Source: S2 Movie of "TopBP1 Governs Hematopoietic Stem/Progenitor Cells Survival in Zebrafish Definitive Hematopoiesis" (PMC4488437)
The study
The authors screened families of ENU-mutagenized zebrafish by in situ hybridization for c-myb, a marker of blood stem and progenitor cells, and recovered a mutant line called cas003. They study what the mutation does to blood formation in the embryo, and examine the vessels and blood flow because these are known to matter for blood stem cells.

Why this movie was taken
It is part of the basic description of the mutant. It shows one living cas003 mutant embryo at 5 days post fertilization (dpf) in bright field; S1 Movie is the matching wild-type sibling at the same age. There is no fluorescent marker; grey levels are transmitted light only. Single panel, whole embryo in side view, no printed labels, clock or scale bar. According to the methods, embryos for bright-field imaging were anaesthetised with tricaine and mounted in methylcellulose. The 60 frames have no stated frame interval, duration or scale.

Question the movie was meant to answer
What do the heartbeat and blood circulation look like in a cas003 mutant embryo at 5 dpf, compared with a wild-type sibling?

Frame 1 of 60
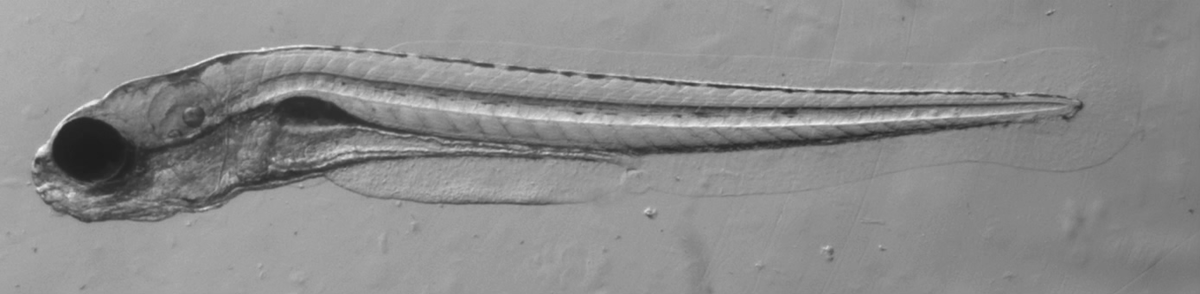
This cas003 mutant larva depends on a closed circulation driven by a two-chambered heart, which lies ventrally in the throat, below the ear. At 5 dpf in zebrafish generally, the ventricle pumps blood through the gill arches into the dorsal aorta under the notochord; blood returns through the caudal and cardinal veins to the atrium. The same vessels serve blood formation: stem cells bud from the aortic floor at about 1.5–2 days, helped by flow, then settle in the caudal haematopoietic tissue and later seed the thymus and kidney. A mutant short of c-myb-positive cells could therefore have a failing pump or vessels, or a fault within the blood cells themselves. Filming heartbeat and flow helps separate these.

The trunk is well built, with a straight axis, regular notochord and chevron-shaped muscle blocks, and the ear holds two otoliths. The pericardium is not obviously swollen, so the fluid build-up common in severe heart failure is absent. Other organs lag behind the wild-type sibling of the same age: the eye is roughly a fifth narrower, the swim bladder is a thin dark lens with no gas bubble, and the gut is thin and less folded. The mutation therefore probably affects growth beyond blood. One still cannot show contraction or moving blood cells.

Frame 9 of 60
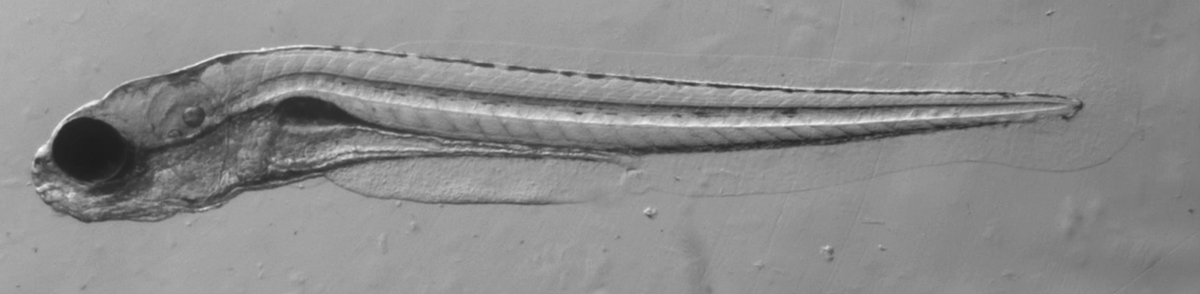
The mutant's heart is beating and its blood is circulating. The tissue below the ear, just in front of the shoulder bone, changes and returns about every 2.3 frames, while the ear beside it stays still; a chamber filling and emptying explains a rhythm confined to this site. Blood cells stream tailward in the dorsal aorta under the notochord and headward in the vein below it, so the loop from pump to tail and back is closed. Aortic cells cover about 1% of body length per frame behind the swim bladder and about 0.6% in the tail. In wild-type larvae flow also slows tailward, because intersegmental vessels draw blood off along the way (PMC9251365).

The trunk, tail and jaw make no twitch or swimming stroke. Tricaine explains this, because it blocks the sodium channels that nerve and skeletal muscle need to fire, whereas the heart generally keeps its own rhythm at working doses. The walls of atrium and ventricle cannot be told apart at this size, so the beat is seen as a rhythm, not as a measured stroke.

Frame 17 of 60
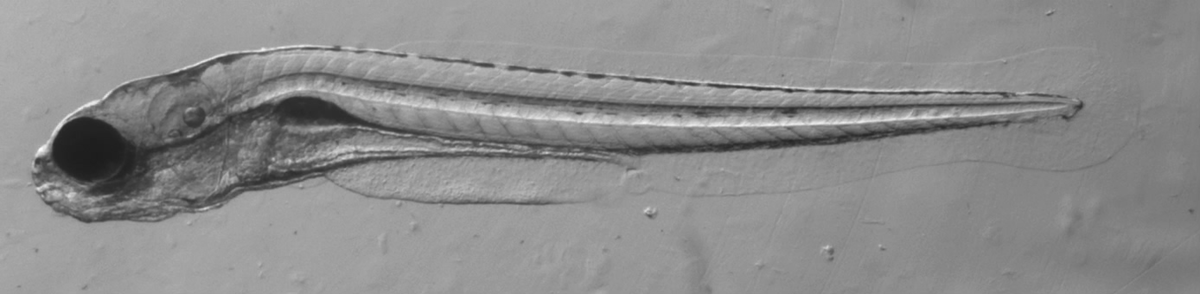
The mutant's heart keeps beating, and blood keeps moving through all the main trunk vessels. Cells in the caudal vein creep headward at about 0.2% of body length per frame, then travel more than twice as fast in the cardinal vein above the gut. Known wild-type larvae also have faster venous flow toward the head, where blood from successive intersegmental vessels joins a single trunk after the branching tail plexus (PMC9251365). Small vessels between the muscle blocks carry cells too: some rise from the aorta and others descend to the vein, so the side loops are open as well as the main line.

The front of the gut also begins to change shape. Its lower wall and folds shift slightly relative to the muscle above, by much less than the width of the gut. This is probably weak motility, since smooth muscle can contract by calcium currents under tricaine. The ear and otoliths stay fixed, so the throat rhythm is not head drift.

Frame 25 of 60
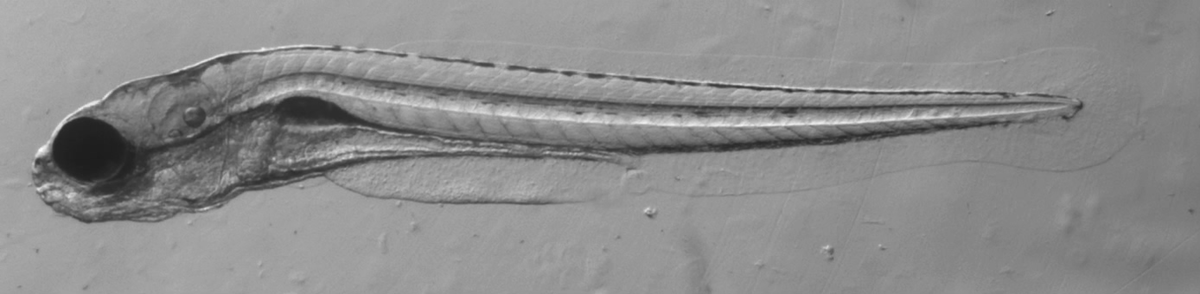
The mutant's gut is moving slightly while its circulation continues. The front of the gut goes on shifting, and changes now also appear in the lining of the middle and hind gut, although the muscle beside it shows nothing comparable once slow whole-trunk drift is allowed for. This is probably weak gut motility, which smooth muscle can sustain by calcium currents under tricaine. The later involvement of the hind gut would fit a contraction spreading backward, but no wave front can be followed.

Blood flow around the gut is a separate process. Cells move along the vessel beneath the gut toward the head and flicker through fine vessels that cross the gut wall, so the intestine is perfused. In the trunk, cells in the aorta still run tailward and those in the vein headward, at nearly the earlier speeds. A dark cell or small clump, descending an intersegmental vein of the tail since about frame 10, reaches the caudal vein near frame 25; this shows the route by which side-loop blood rejoins the return flow.

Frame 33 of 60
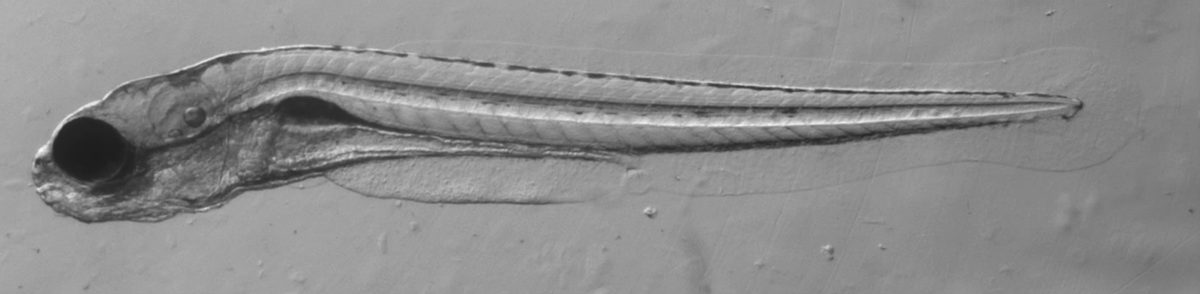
The mutant's heart is still beating with the same short cycle, and the blood it drives is still travelling. The rhythmic change stays below the ear and in front of the shoulder bone, while the ear, otoliths and skull base stay still and the jaw does not open, so head drift or breathing cannot account for it. Moving cells in the aorta and veins settle what the throat alone could not: the beat produces forward flow along the whole trunk. I still cannot separate atrium from ventricle or assign systole and diastole.

The aorta keeps its gradient, faster behind the swim bladder and slower in the tail, so blood is probably being shared out among the intersegmental vessels. Cells leave by some of these vessels and return by others. The gut has become much quieter, with only a small remainder of the earlier shift, so that movement was brief rather than a sustained peristaltic rhythm.

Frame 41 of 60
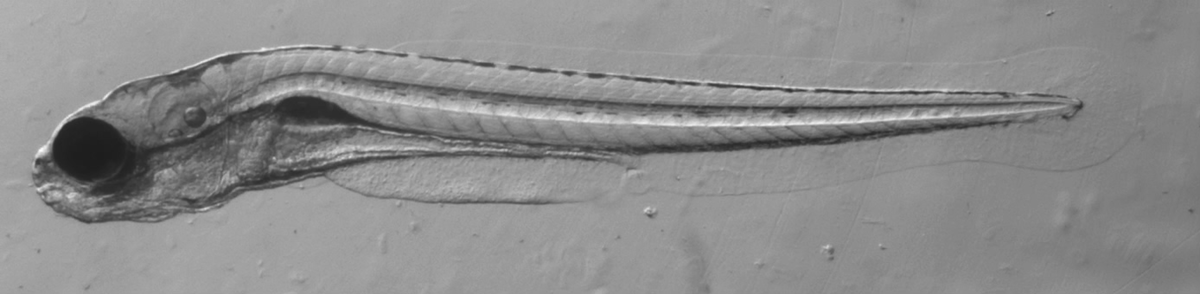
The mutant's circulation is steady, with no new event in this interval. The heart region keeps its short cycle, aortic cells run tailward at about 0.65% of body length per frame in the tail, and venous cells return headward more slowly in the tail plexus than in the cardinal vein. Flow stays continuous rather than stopping between beats, which is expected when elastic vessels and a steady rhythm keep pressure up through diastole. Intersegmental vessels still carry single cells up to the dorsal vessel or down to the vein.

The cycle of about 2.3 frames is the simplest reading; a slow camera can disguise a faster rhythm. Wild-type larvae at 4 dpf beat about 3.5 times per second (PMC9251365), and two to three and a half beats per second here would make the frame interval roughly 0.13–0.22 s. That is an inference, so no rate in beats per minute can be given. The pericardium shows no new swelling, but a recording of seconds would be too short to reveal any.

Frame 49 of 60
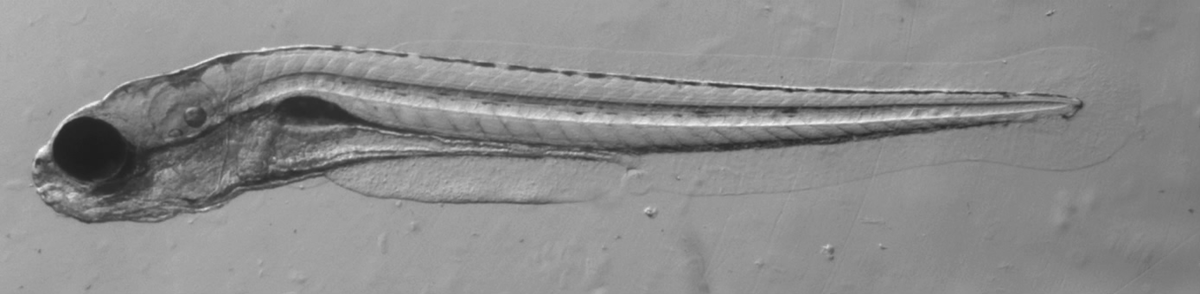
The mutant's heart and circulation continue unchanged. The throat rhythm remains more than twice as strong as the variation in the neighbouring ear, aortic cells still move tailward, and the cardinal vein still carries them back toward the head. Blood also flows in the vessel under the gut and in fine vessels crossing the gut wall, so the organ beds are perfused as well as the main trunk loop. The gut itself shows little further change of shape.

This flow is better evidence of a working pump than the larva's intact appearance. Zebrafish at this age are small enough to take up much of their oxygen by diffusion through the skin, and mutants without a heartbeat can survive for several days. The lack of pericardial swelling adds a longer view, because oedema usually builds over hours, and it suggests that output has been adequate up to now. It does not show that output is normal.

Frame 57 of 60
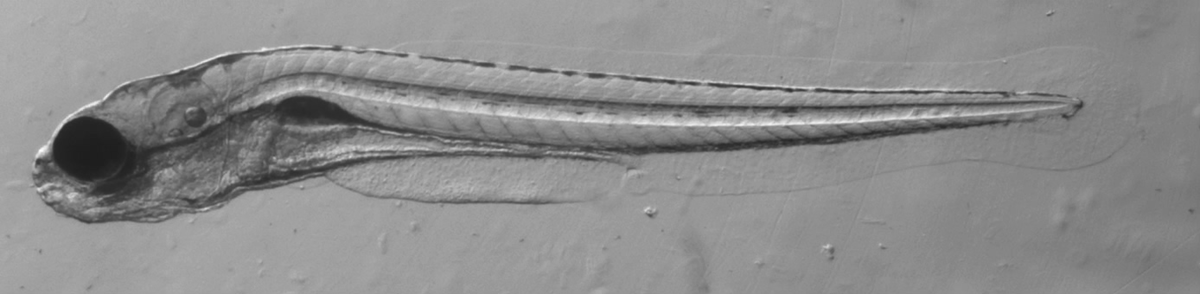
The mutant's blood keeps flowing on the same route, driven by the same regular throat rhythm. Aortic cells travel tailward, slowing toward the tail, and venous cells travel headward, speeding up as they leave the tail plexus. Intersegmental vessels carry cells in both directions, up from the aorta and down to the vein. The caudal vein runs through the caudal haematopoietic tissue, where stem cells lodge after leaving the aorta, so this niche is receiving blood at 5 dpf.

Flow needs careful reading. In zebrafish the primitive wave supplies most circulating red cells until about 4 dpf (PMC10281259), and it does not need c-myb-dependent stem cells, so a larva lacking those stem cells can still have moving blood at 5 dpf. The moving cells therefore do not show that stem cells are present. An open, perfused vessel system makes a complete lack of circulation an unlikely cause of a blood defect, and fits a fault arising within the stem cells, but does not prove it or show what flow was like when they emerged days earlier.

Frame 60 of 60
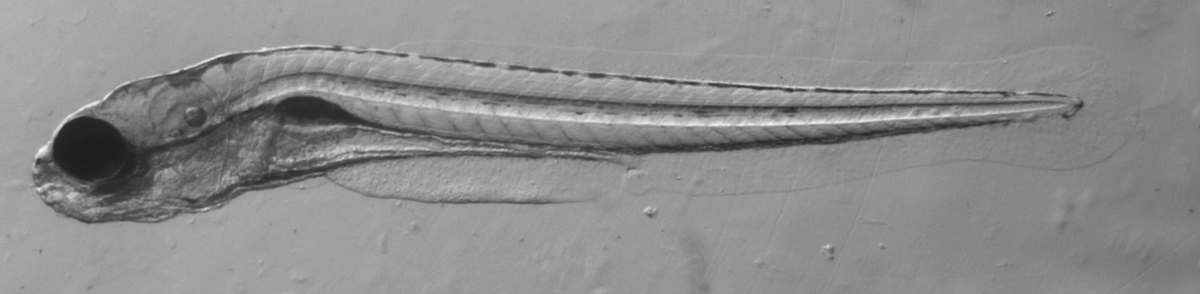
The mutant larva ends the recording with its heart beating and blood circulating through the aorta, cardinal and caudal veins, intersegmental vessels and gut. Neither the rhythm nor the speed has changed noticeably, so this circulation is stable over the recording.

The thin line descending behind the ear is probably the cleithrum, the shoulder bone that borders the gill chamber. The beating tissue lies in front of its lower end. Blood cells also move down the pale column behind it toward the heart, so this path probably includes the common cardinal vein, which returns trunk blood to the atrium.

The wild-type sibling shows what is unusual. Its tail aorta carries blood about 3–4% of body length per frame against about 0.6% here, its caudal vein about 2.5% against 0.2%, and its heart region moves more strongly. If both were filmed at similar speed, the mutant circulates blood sluggishly at a nearly normal beat rhythm. A smaller stroke could explain this, but so could deeper anaesthesia, since tricaine can cut stroke volume with little change in rate in wild-type embryos (PMC1955438). The absence of obvious pericardial oedema argues against severe, long-standing heart failure.

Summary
The zebrafish heart drives blood through the gill arches into the dorsal aorta, and veins along the trunk and tail return it. Flow also helps blood stem cells emerge from the aortic floor at about 1.5–2 days, so a pump or vessel defect could cause a blood defect. This cas003 larva, anaesthetised at 5 dpf, has a beating heart and a complete circulation from frame 1 to frame 60. The heart region below the ear repeats about every 2.3 frames. Blood cells run tailward in the aorta, at about 1% of body length per frame behind the swim bladder and 0.6% in the tail. They return headward at about 0.2% in the caudal vein and 0.5% in the cardinal vein. Intersegmental and gut vessels also carry cells. In wild-type larvae the aorta likewise slows tailward and the vein speeds up headward, as side vessels shunt blood between them (PMC9251365). The gut shifts weakly around frames 9–25, then quietens. There is no swimming stroke, as expected under tricaine, and no obvious pericardial oedema. The frame interval is unknown, so times are frame numbers only.

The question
The movie shows that heartbeat and circulation are present and steady in the mutant. The vessel loop is open, so absence of circulation cannot explain a blood defect at this age. The sibling has a similar rhythm, about one cycle every 2 frames, but its heart region moves more strongly and its blood covers far more distance: about 3–4% of body length per frame in the tail aorta and 2.5% in the caudal vein. If the two movies have similar frame intervals, the mutant's flow is several times slower. That does not yet make it a mutant trait, since there is one animal of each kind and anaesthesia may differ. Neither beat rate in real time nor stroke volume can be measured, and a slow camera could disguise a faster rhythm. Flow at 5 dpf does not prove normal flow when stem cells emerged.

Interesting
1. Blood moves slowly although the rhythm is close to the sibling's. A weaker stroke, higher vascular resistance or deeper anaesthesia could cause this; tricaine can lower stroke volume with little change in rate (PMC1955438). My confidence in slow flow is moderate, and in a genetic cause low. High-speed imaging of several genotyped larvae at matched tricaine doses, from 1.5 days onward, would test it.

2. The swim bladder holds no gas bubble, whereas the sibling's is inflated; the dark lens is probably pigment over an empty bladder. The eye is also clearly smaller and the gut thinner and less folded. The mutation may slow several fast-growing tissues rather than blood alone. My confidence in the differences between these two animals is high, but in the cause low. Measuring eye, gut and bladder, and labelling dividing and dying cells in genotyped siblings, would test it.

3. The front of the gut moves first and the hind gut later, but the shifts are small and brief. This could be one weak contraction passing backward, or two unrelated movements. My confidence is low. Longer timed recordings at several tricaine doses, with sibling controls, would separate these.

